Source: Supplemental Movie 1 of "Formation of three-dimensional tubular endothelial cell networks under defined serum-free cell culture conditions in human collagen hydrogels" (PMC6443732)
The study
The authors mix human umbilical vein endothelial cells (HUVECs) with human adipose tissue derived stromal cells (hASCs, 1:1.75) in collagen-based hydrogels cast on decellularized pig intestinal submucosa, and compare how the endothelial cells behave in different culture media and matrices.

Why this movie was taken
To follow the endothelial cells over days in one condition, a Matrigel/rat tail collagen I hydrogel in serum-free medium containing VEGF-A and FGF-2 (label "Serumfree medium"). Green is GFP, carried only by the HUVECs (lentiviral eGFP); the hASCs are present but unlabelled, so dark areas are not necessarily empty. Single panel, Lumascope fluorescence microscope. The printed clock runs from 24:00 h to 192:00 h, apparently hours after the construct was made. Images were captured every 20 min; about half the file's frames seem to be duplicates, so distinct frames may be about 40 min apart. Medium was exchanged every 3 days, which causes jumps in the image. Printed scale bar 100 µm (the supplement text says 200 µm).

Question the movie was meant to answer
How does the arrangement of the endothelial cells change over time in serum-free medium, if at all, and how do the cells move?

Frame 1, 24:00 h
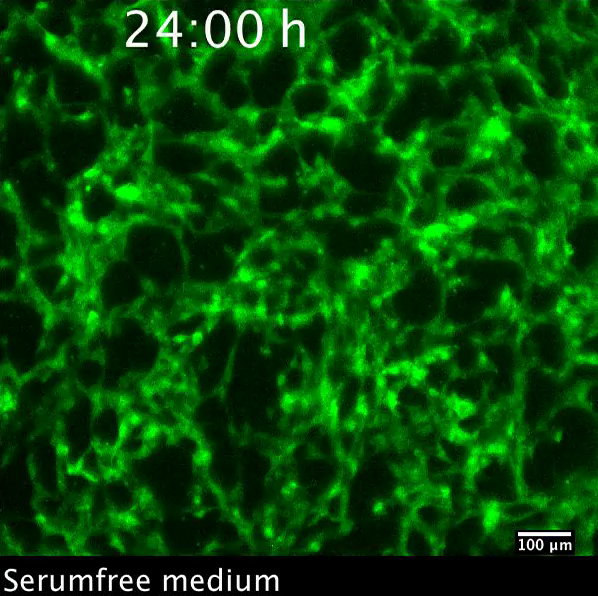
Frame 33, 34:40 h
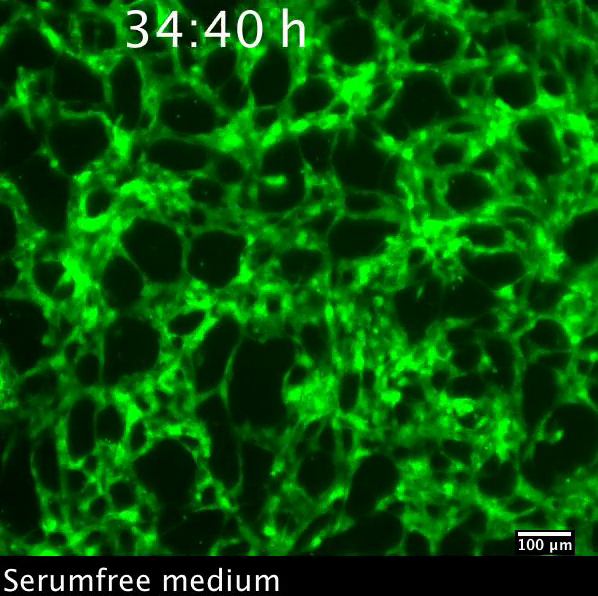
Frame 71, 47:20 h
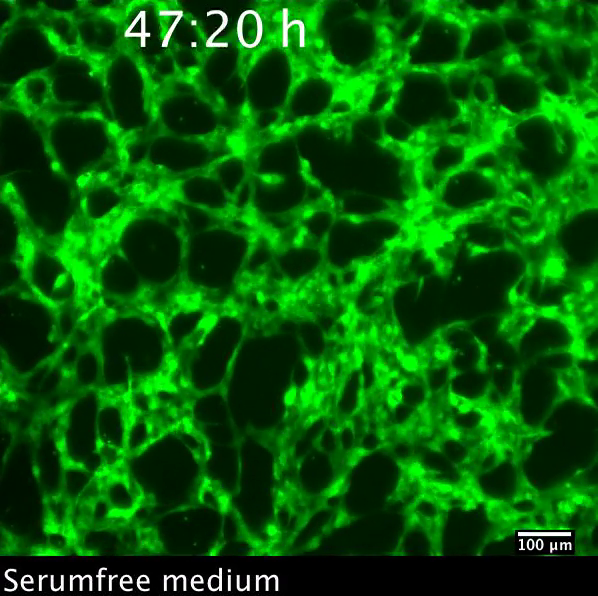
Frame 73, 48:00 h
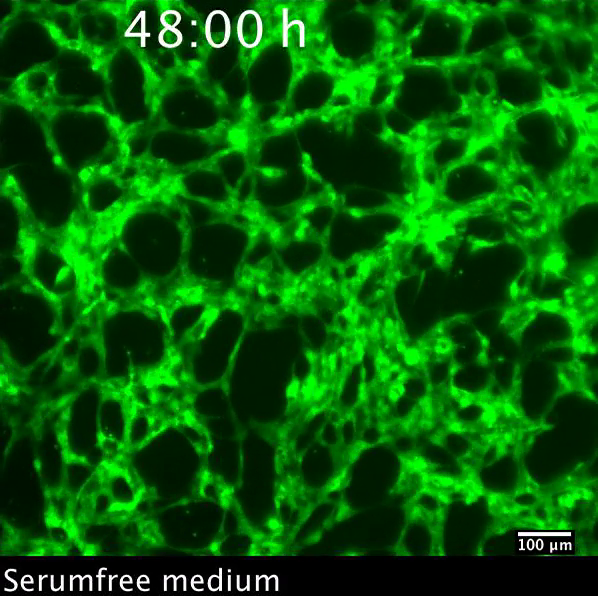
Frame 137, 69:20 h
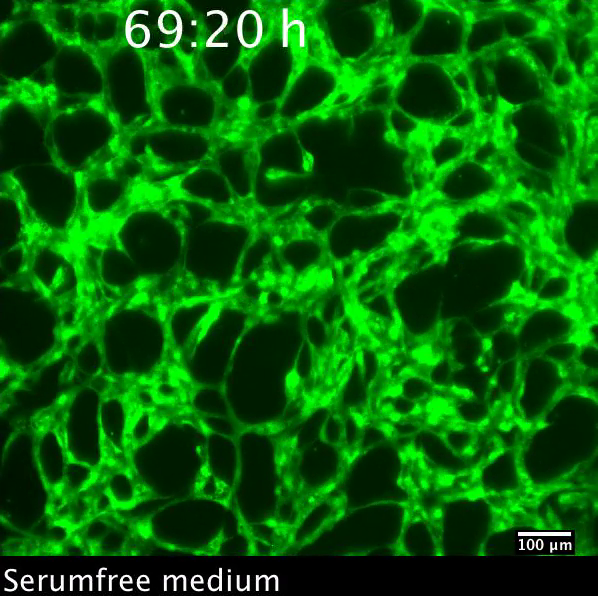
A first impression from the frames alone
A transient whorl of curved HUVECs, resembling the nested arcs seen later in the third area. Seen: at about 43-48 h several HUVECs right of the node lie in curved, nested arcs around a small centre, clearest at 47:20-48:00 h. The pattern is weak by 52:40 h and not recognisable by about 57 h. The notes describe nested arcs only in the third area (145-152 h), where they also loosened. Inference: swirling round a small core may be a recurrent, temporary state of crowded HUVECs. Cells could rotate collectively, wrap an unlabelled hASC or matrix knot, then unwind into struts when tension pulls them straight. Collective rotation is known for confined endothelial sheets, but nothing here yet shows rotation.

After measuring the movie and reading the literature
Curved cell "whorl" shows no steady rotation
A brief swirl-like pattern among vessel-lining cells, seen once as it came and went, lies around two small gaps that were there before and after it, and motion tracking found no steady turning of the cells as a group.

What cannot be tested comes first. One widefield plane gives no depth, the stromal cells are unlabelled, and the other two movies are fixed day-14 models. So neither the core of the pattern nor any cause of it can be established. Only one whorl was followed through appearance and fading.

That pattern is visible. Right of the star-shaped node, nested bright arcs stand out at about 46-50 h and fade by about 52 h (2, 4, 10). The stage jump at frame 71->72 did not make them, because they are present by frame 66 (6, 10). Nor did whole-field refocusing: local contrast changes while field contrast does not (5). A local focus change remains possible.

After drift removal, two small dark gaps can be followed here from 32 to 65 h, before and after the pattern (10, 17). The lower gap is narrow at 45-47 h and wider by 55 h; a curved bright edge appears in the upper gap at 47 h (17, 40). The arcs lie along and across these gaps. But narrowing is not enough by itself: the lower gap is as narrow at 65-67 h without a whorl at 65 h, and the bright edge in the upper gap stays after the whorl fades (10, 17, 40).

Did cells rotate together? In three windows of 7, 6 and 4 frame pairs, tangential flow was +0.097+/-0.060, +0.012+/-0.048 and -0.078+/-0.043 px per 40 min. Adding a synthetic turn of 1 degree per 40 min shifted each window by about 0.27-0.30 px, so a steady turn of that size would have been seen (40). Against this reading, one centre reaches the 94th percentile of control positions before the peak, the opposite direction reaches 94-96th later (14), and two parts of the outer ring drift 30-40 degrees while another stays fixed (15). Slower or single-cell sliding is therefore not excluded.

The look-alike in the third area lies round a gap that stays open to at least 173.7 h (17). It shows a very weak anticlockwise flow, about 0.2 degree per 40 min (40), not corrected for several centres tried (16). Two motifs chosen by eye do not show a recurrent cell state.

The best reading, by inference, is chance alignment of HUVECs round two gaps in a remodelling network, perhaps with overlap in depth. The source paper reports movement along cords and limited rearrangement, and shows no whorl in its text passages read, its five figures or its supplement (12, 13, 18, 19, 25, 26, 39, 41). Changing lacunae in endothelial networks are published (32); true endothelial vortices have measured circulation (31), which was not found here. Interest is low.

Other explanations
(1) Cells or cords at different depths overlapping, or moving in and out of focus. For: local contrast changes while the field does not (5); day-14 constructs are multilayered, about 75 um high (22, 25). Against: the two gaps can be followed continuously (10), though that does not exclude overlap. Needs a z-stack; cannot be run. About 25% as main cause.
(2) Collective rotation of HUVECs. For: weak early clockwise tendency and partial band drifts (14, 15, 40). Against: about zero at the peak (+0.012+/-0.048), then slightly opposite; 1 degree/40 min would have shown (40). About 4%. Sliding of single cells or slower turning is not excluded.
(3) Active wrapping round an unlabelled hASC or matrix knot. No test possible: hASCs unlabelled; alpha-SMA images are day 14 only (19, 41). About 6%.
(4) Drift, splice or whole-field refocus: excluded as cause (5, 6, 7, 10).

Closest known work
Nearest: PMC12074657 (passages opened): HMEC-1 networks on Matrigel; lacunae merge, small ones close and new ones form during remodelling. Same: small gaps among endothelial cords changing as the network remodels. Differs: 2D, 24 h, no stromal cells, no nested arcs described in the passages read. What is left as new: only the look of one brief nested-arc arrangement, with no demonstrated mechanism.
PMC4268690 (passages opened, 31): ordered vortices about 30 min after division in a confluent endothelial sheet, averaged over 100 divisions; circulation measured there, not found here.
PMC6594931 (passages opened, 37): endothelial U-turns and mixing in sprouts; local shuffling, no whorl in passages read.
PMC4686989 (abstract only, 33): coherent rotation of confined epithelial cells, model.
PMC7559300 (searched, 38): related hydrogel networks; no match for whorl, circular, rotat, time-lapse.

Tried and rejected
Concentricity map as whorl detector: dominated by round gaps (8). Tracking the bright lower-right blob: it splits and merges, no steady path (36). "The gaps closed and reopened" as sole cause: narrowing recurs at 65-67 h without a whorl at 65 h (10, 40). Third-area circulation: -0.046+/-0.017 (R 28) and -0.059+/-0.019 (R 40) px/40 min, n=8 frame pairs, about 3 SEM from zero; +/-1 degree controls read +0.212/-0.299 and +0.224/-0.338 (40), so about 0.2 degree/40 min, some 3 degrees over 10 h. Against control positions it reaches 92-98.6th percentile at frames 367-381 and falls later (16); several centres and windows were tried without correction, so real slow turning there is neither proven nor excluded. First script failed on import (1).

